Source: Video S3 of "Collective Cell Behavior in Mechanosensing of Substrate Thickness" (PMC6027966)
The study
The authors grow human osteosarcoma MG63 cells, alone or as colonies, on soft (1 kPa) fibronectin-coated polyacrylamide hydrogels of different thickness attached to glass, and measure cell shape and movement of the gel surface.

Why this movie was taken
It pairs views of colonies with views of the marker beads in their gels. Left column, thin gel (about 20 µm); right column, thick gel (about 200 µm). Top row, phase contrast of the cells; bottom row, wide-field fluorescence of 0.5 µm red fluorescent beads embedded in the gel, shown in grey; the beads mark the gel, not the cells. Cells were seeded sparsely 2 days before filming so that small colonies could form from single cells; no drug treatment is stated for this movie. 10× objective, one image every 18 min. The printed clock runs from 0 h (day 2 after plating) to 94 h. Scale bar 100 µm.

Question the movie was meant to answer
How do the colonies and the bead pattern in the gel change over time, and does either depend on gel thickness?

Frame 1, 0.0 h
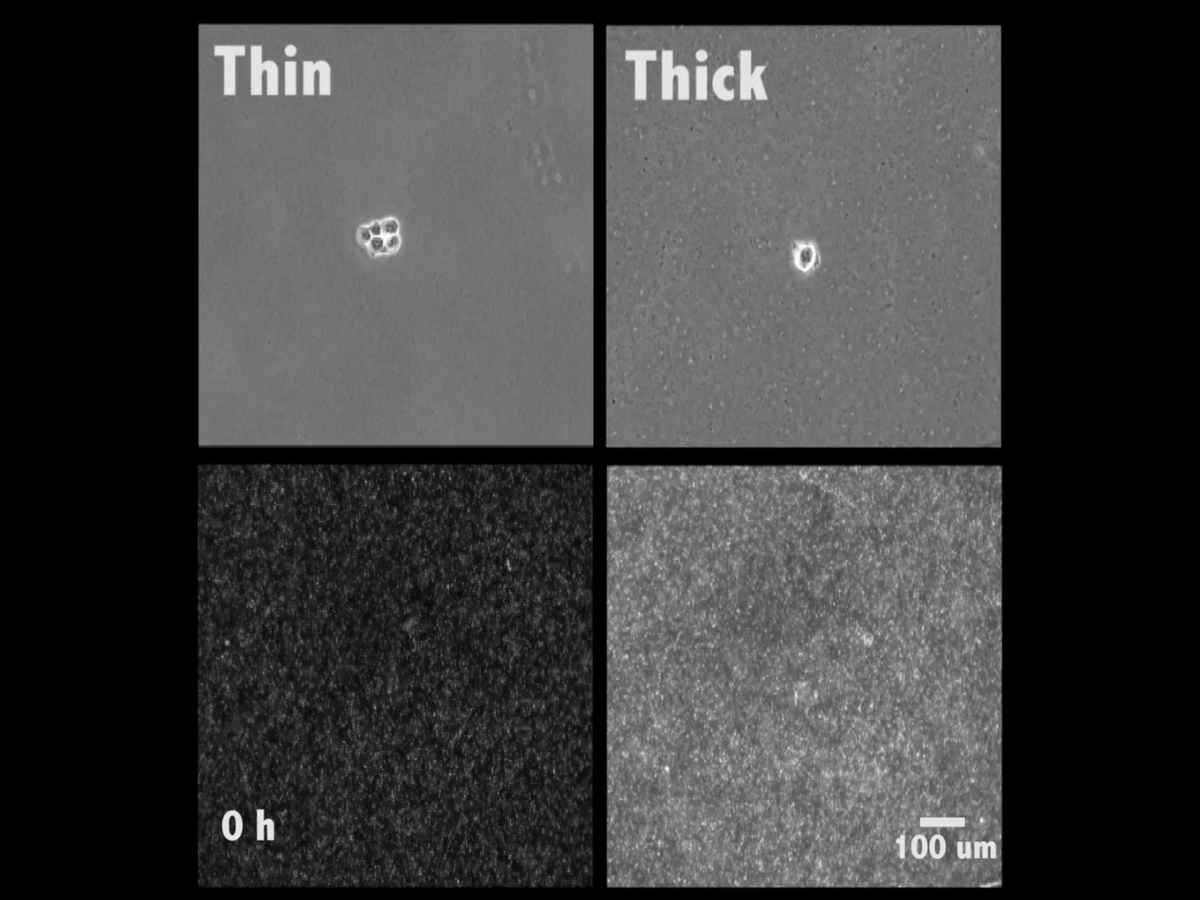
MG63 osteosarcoma cells grip the fibronectin coating through integrins, and their actomyosin contraction pulls on the 1 kPa gel beneath. On so soft a substrate, adhesions and stress fibres usually stay poorly developed and cells spread little. The gel is bonded to glass, which resists shear: a thin layer should feel stiffer than a thick one if the cells' pull reaches deep enough. In other work, groups of cells contract their substrate more than single cells and so feel deeper into it [PMC11444768], so a colony could sense glass that a single cell cannot. The embedded beads report gel deformation, so the experiment asks whether growing colonies spread and deform the gel differently on the two thicknesses.

Two days after plating, both groups are small and compact. The thin gel carries a cluster of about five or six rounded cells, probably one clone, roughly 100 µm across; the thick gel carries one cell or a tight pair, about 60 µm across. Their bright phase halos and lack of broad lamellae fit weak spreading. The unequal starting sizes will complicate later comparison. Beads look like tall ovals in both gels, so the image is probably stretched about 1.4-fold along one axis; colony lengths along it are scaled down here. A small bright patch coincides with the thick-gel cells, perhaps local bead crowding or cell-associated fluorescence. One frame cannot measure displacement.

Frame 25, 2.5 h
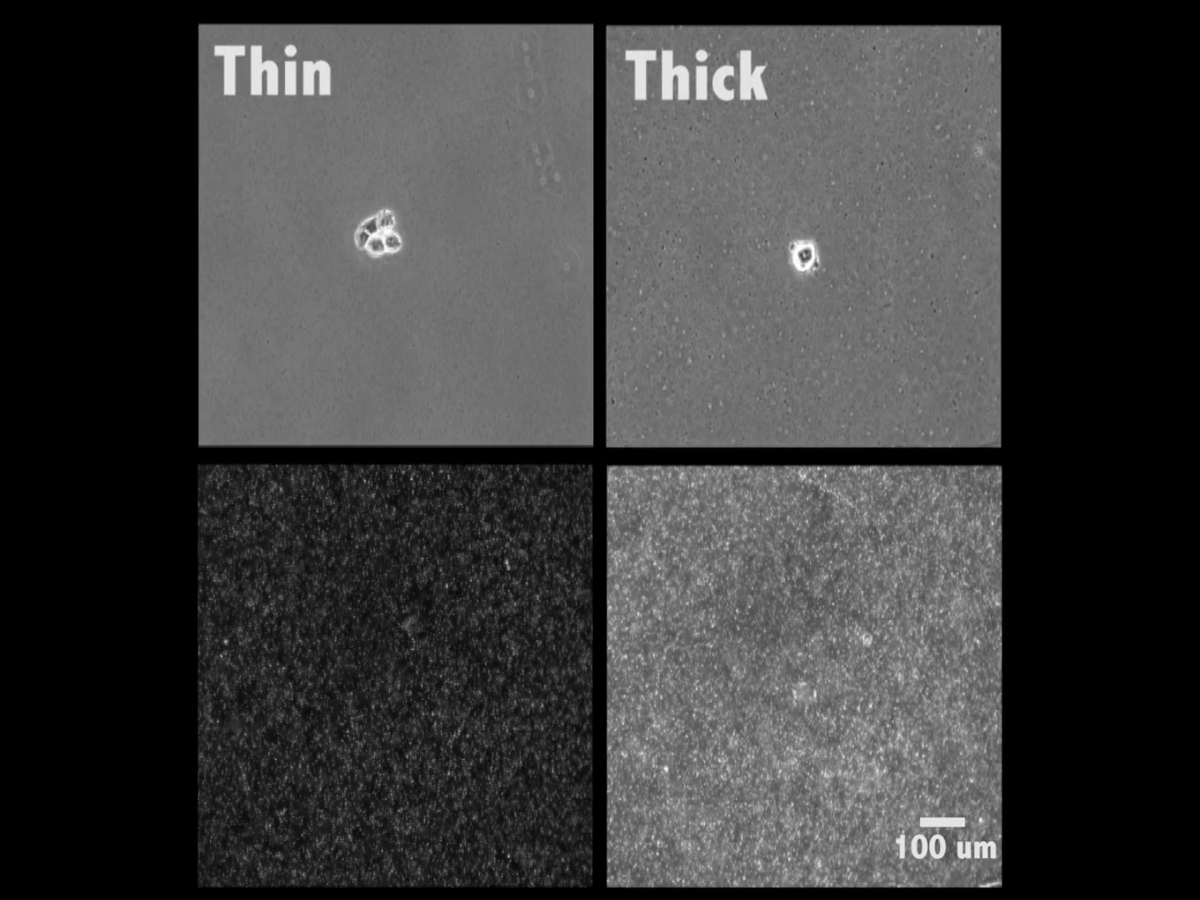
The thin-gel cells are rearranging against one another while staying attached as one colony. Most of the change comes late in the interval: cells on one flank become longer and more angular, one cell bulges outward, and two neighbours stay rounded and bright-edged. The colony is still about 100 µm across with no clear gain in cells, so this looks like shape change and repacking rather than growth. Actomyosin tension passed through cell–cell junctions, probably cadherin-based, could drive it, since weak grip on the soft gel would let cells pull on each other more easily than they spread.

The thick-gel cell or pair stays compact and in place, with only small changes at its edge, perhaps short protrusions or blebs.

Neither bead field visibly shifts, so any traction displacement is below what can be seen here, a few micrometres at most. The thick-gel bright patch persists beneath the cells, but its origin remains unclear. No thickness effect can be read yet.

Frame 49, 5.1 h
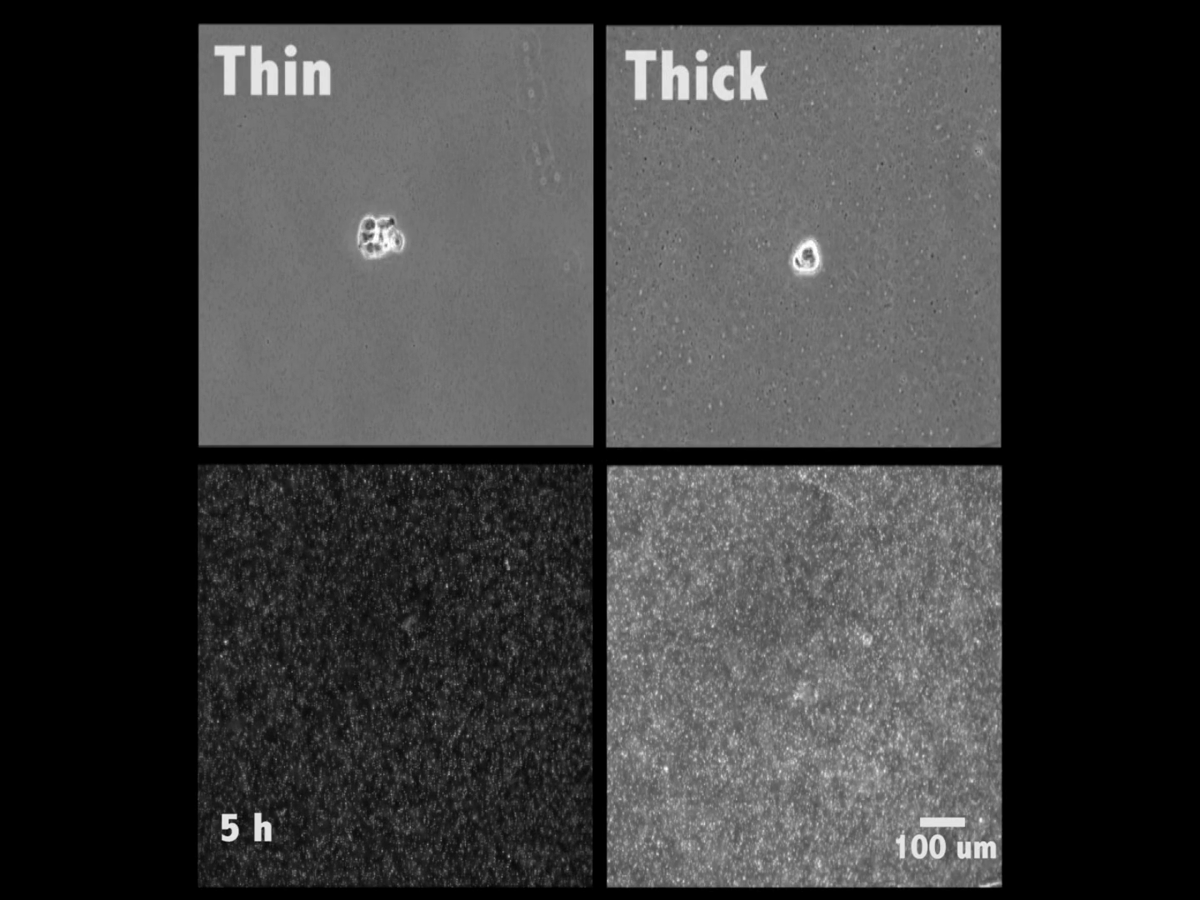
A thin-gel cell divides, and its neighbours keep exchanging positions inside a colony that holds together. Soon after 2.5 h, a large round cell at the margin elongates and splits, and by about 3.5 h two smaller cells lie side by side in its place. The speed, the preceding rounding and the matched pair fit mitosis. The colony's footprint hardly changes, so cells are added by subdivision rather than by spreading. The elongated flank cells shorten, rounded neighbours shift around the edge, and by 5 h the group is a compact, nearly round cluster with about seven outlines. This fits cell–cell adhesion and cortical tension outcompeting weak grip on the soft gel.

The thick-gel cell or pair loses the small projections at its sides and ends with a smoother, slightly angular outline. It has probably withdrawn short-lived protrusions that never matured into stable adhesions.

The bright patch under the thick-gel cells changes shape over the same hours, while beads farther away stay put. That weakens a fixed clump of beads as its cause, leaving local gel deformation, cell-associated fluorescence or light bent by the rounded cells. Neither gel shows beads drawn toward its cells yet, so a thickness effect is still unproven.

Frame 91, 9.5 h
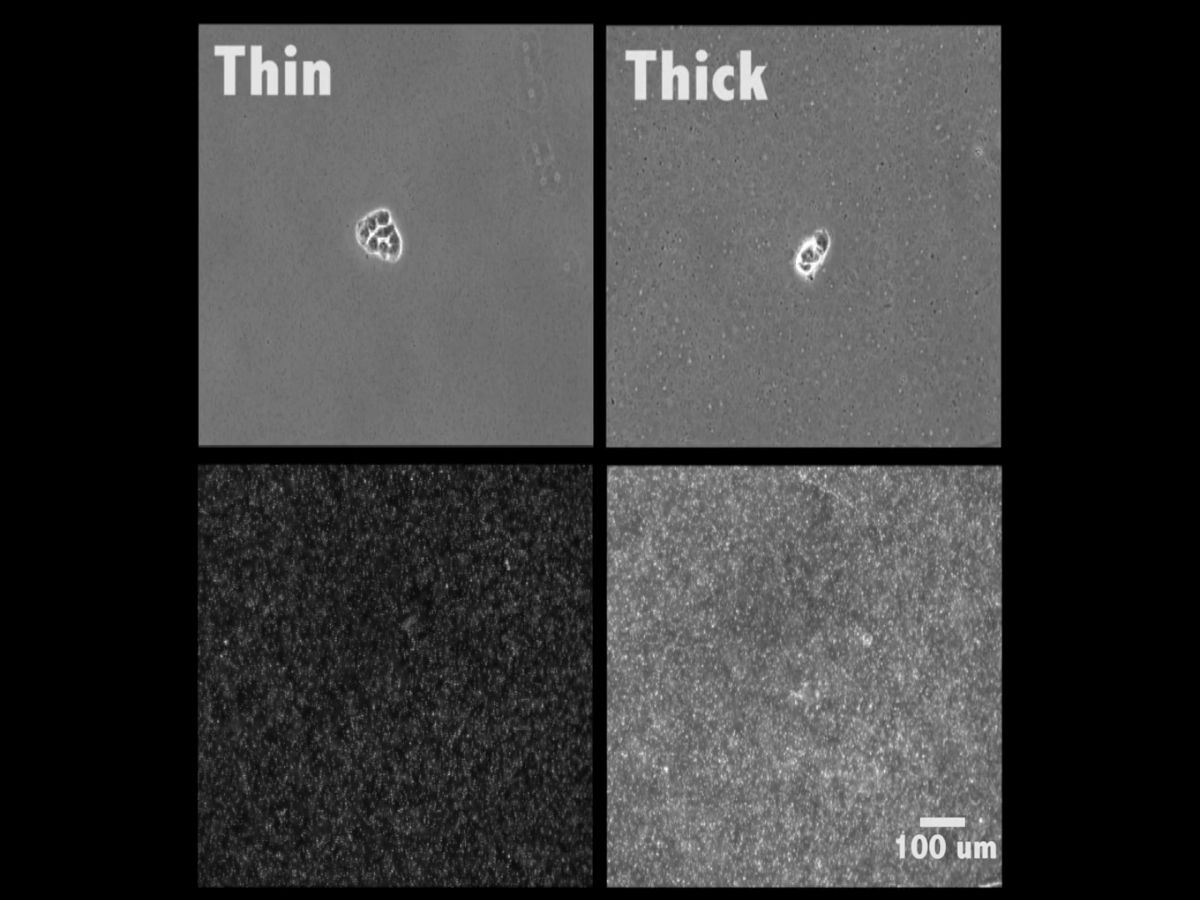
The thick-gel group changes most: within an hour of the last frame one part pushes out to one side, stays out for several hours, then broadens. By 9.5 h the rounded unit is an elongated group about 90 µm long, with two or three cell outlines. At least two cells are therefore present, though a division cannot be told from a hidden neighbour sliding out of the stack. The long-lived lobe is probably a whole cell body moving out while held by cell–cell adhesion, rather than a thin lamellipodium.

The thin-gel cells settle into a flatter mosaic: bright overlaps fade, about eight outlines become distinct, and the colony goes from nearly round to tapered and slightly longer. Recent division and cells moving out of overlap into contact with the gel could both raise the count.

As the thick-gel lobe settles, from about 7 h, the beads around it begin to be drawn in. By 9.5 h, beads within 50 µm of the colony edge lie roughly 1 µm closer to it, against 0.2 µm or less around the thin-gel colony. This is the first sign of cell traction on the gel, stronger on the thick one although it carries fewer cells.

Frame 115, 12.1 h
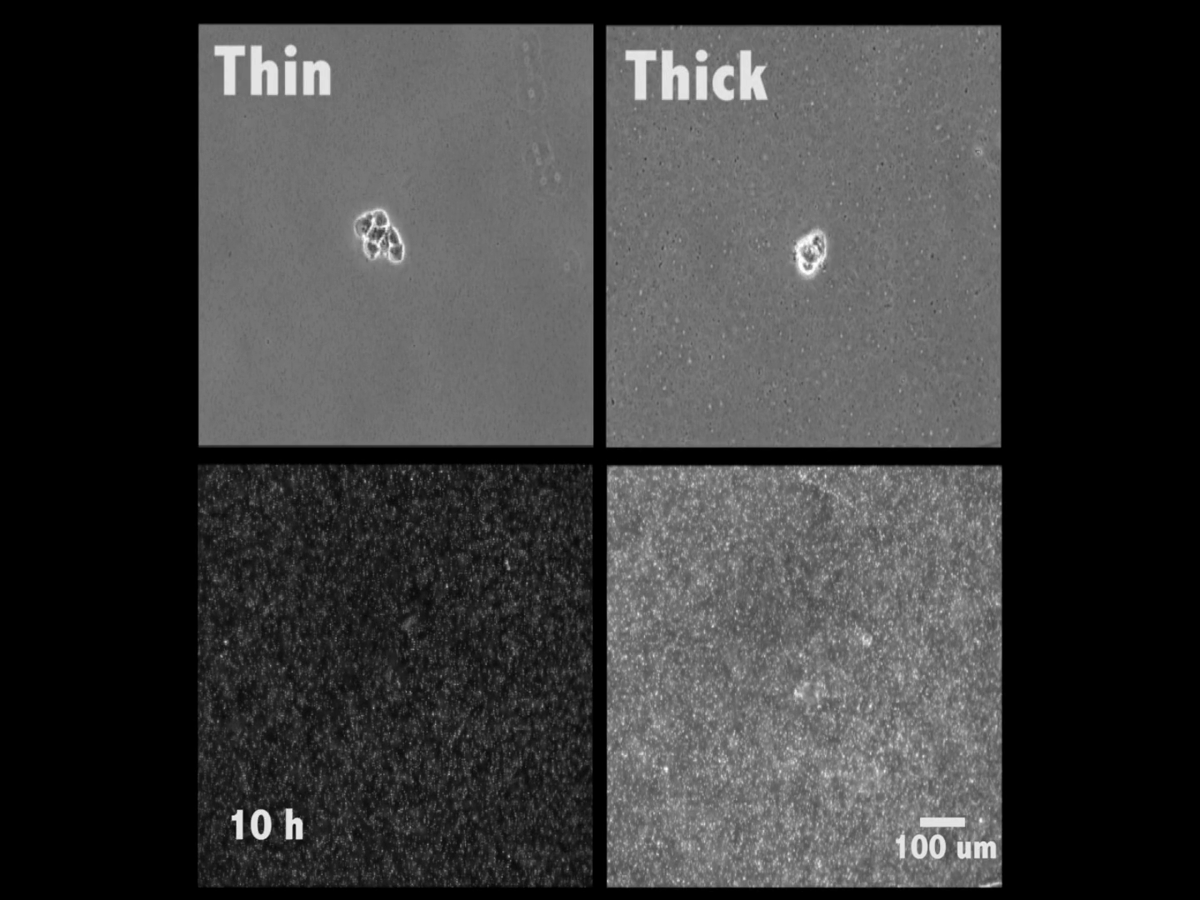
The thin-gel colony loosens along its margin without breaking apart. For the first hour or so the cells keep their flat mosaic; then a cleft opens at the tapered end, leaving the cells there as two separate projections, and the rounded cells at the opposite end bulge outward. The smooth outline becomes lobed, with roughly the same seven or eight cells, so this is rearrangement rather than growth. Cells at the cleft have probably rounded up under cortical tension or lost some contact with each other, while adhesion elsewhere holds the group.

The thick-gel group goes the other way: it stays elongated until about 11 h, then shortens and broadens, and its internal borders blur as cells seem to slide back over one another. Its earlier extension was therefore reversible and did not start steady spreading.

The thick gel stays contracted after that retreat. Beads just outside the cells lie about 1.5 µm inward, and those 50–100 µm away about 0.5 µm, so the pull reaches beyond the colony's own width. Around the thin-gel colony the shift is only about 0.1–0.3 µm. The patch beneath the thick-gel cells becomes more compact with them, which fits this inward pull but does not exclude cell-associated light.

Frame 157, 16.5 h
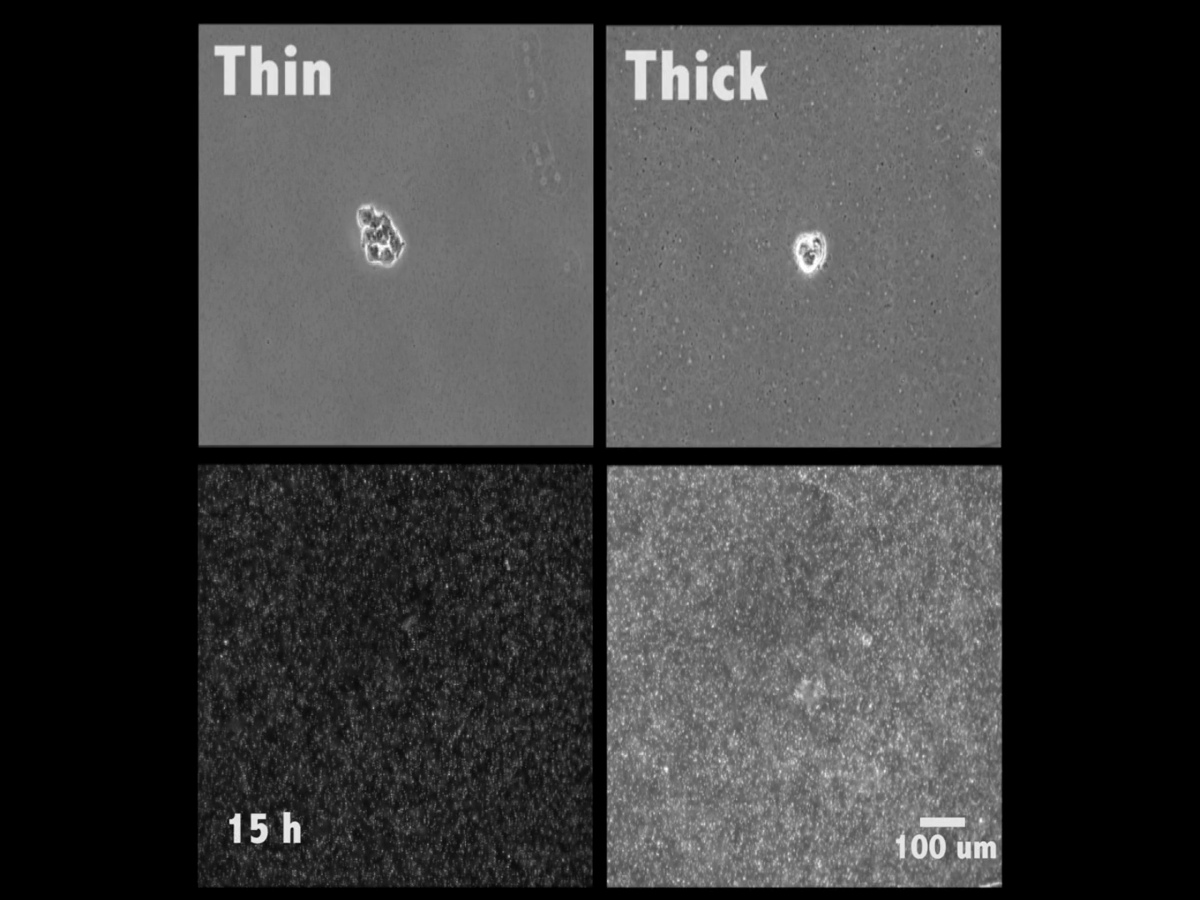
The thin-gel colony closes the cleft reported at its tapered end, then reshapes again. Its cells draw together into a compact group by about 13–14 h, so that gap was a passing loosening rather than the start of separation. From about 15 h a lobe pushes out at the opposite end, the colony lengthens to roughly 100 µm, and its flank becomes angular with a small pointed corner. The internal borders lose their neat mosaic. Cells are probably crawling over and past one another while cadherin-type adhesion holds them; a firm count, and therefore any division, is out of reach.

The thick-gel group stays in place and rounds up into a smoother, bright-rimmed cluster, consistent with cohesion and cortical tension outweighing grip on the gel.

Yet it keeps pulling: beads within 50 µm of its edge remain about 1.5 µm inward of where they started, and those at 50–100 µm about 0.5 µm, against 0.4 µm or less around the larger thin-gel colony. Rounded cells on soft gel are therefore not mechanically idle. The patch beneath the thick-gel group broadens into a rounder shape that matches the cells, again linking it to them without identifying its source.

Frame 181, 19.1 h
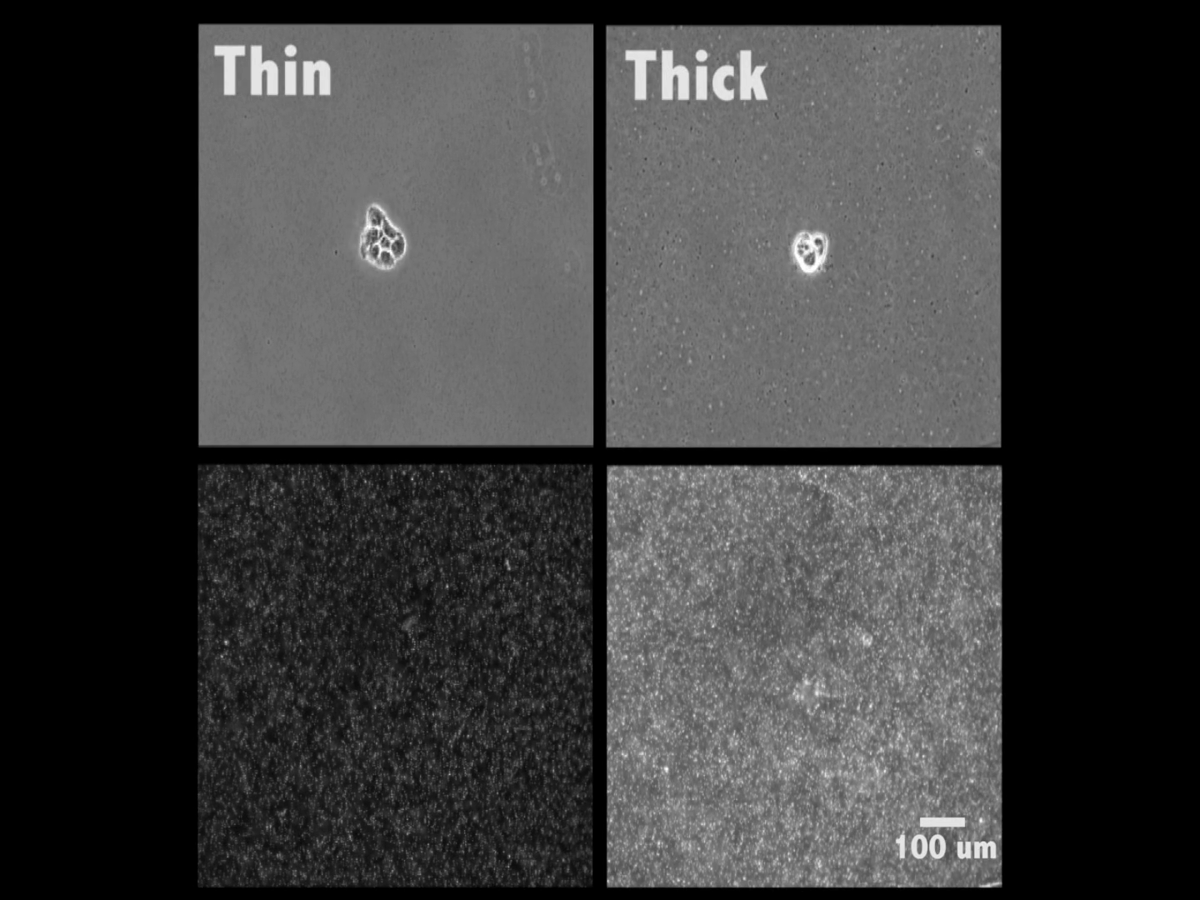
The thin-gel cells sort back into a flat mosaic. The irregular, overlapping group keeps its angular flank for the first hour or so, then its outline rounds and narrow borders reappear between about eight cells. One cell stays out at the tapered end, giving a pear-shaped colony about 105 µm long. Cortical tension and cell–cell adhesion have probably smoothed the broad end as cells slid out of overlap. With no clear gain in number, cycles of piling and flattening explain this better than growth.

The thick-gel group stays compact but becomes notched, and three cell bodies are now easier to distinguish. A hidden cell moving into view could explain this as well as an unseen division.

The patch beneath them gains a thin streak reaching slightly beyond the cell margin, where phase contrast shows no matching protrusion. This may be a local crease or stretch in the gel, favouring deformation over light from the cells alone. Surrounding thick-gel beads remain drawn in by 1–2 µm near the colony. Beads at the thin-gel edge have moved in by up to about 1 µm, but the shift fades within 25–50 µm, as expected if nearby glass limits its spread.

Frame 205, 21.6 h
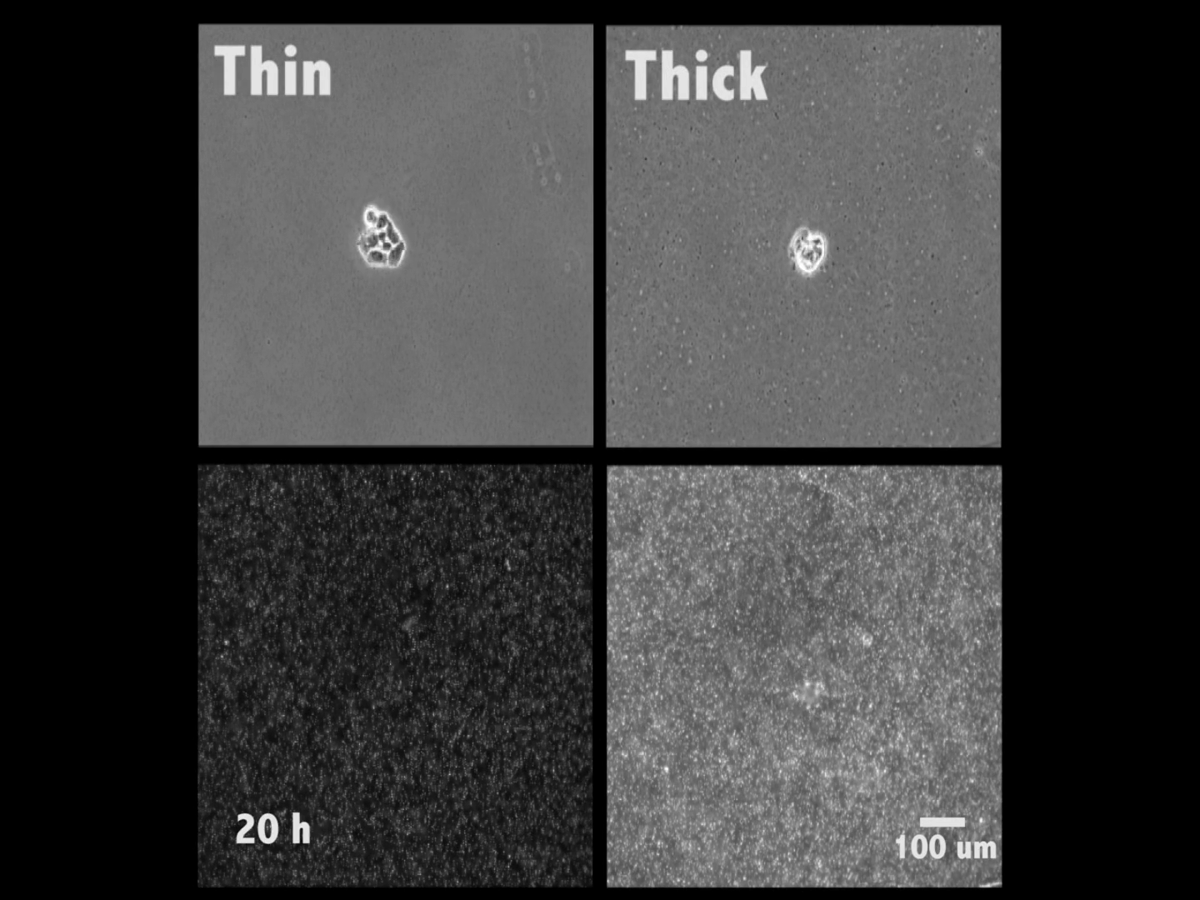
A cell at the tapered end of the thin-gel colony rounds up late in the interval. The colony keeps its flat mosaic until about 21 h, then within about half an hour the elongated tip becomes a bright, ball-like cell still touching its neighbours. That speed fits mitotic rounding, in which cortical actomyosin stiffens and substrate adhesions are reduced, but simple detachment or retraction would look similar. Two daughters in the next frames would decide it. The opposite margin becomes straighter and more angular, probably from tension along the edge cells, while colony length barely changes.

The thick-gel group holds its three-lobed form until about 20 h, then its internal borders become irregular as the cells apparently shift over one another, without spreading outward.

The streak beside the thick-gel patch has faded, so it was not a lasting crease. The wider pull nonetheless grows: beads within 50 µm of the thick-gel edge now lie about 2–2.5 µm inward, and those at 50–100 µm about 0.8 µm. Around the thin-gel colony the shift falls back to about 0.4 µm or less, perhaps because the rounding cell has let go of the gel.

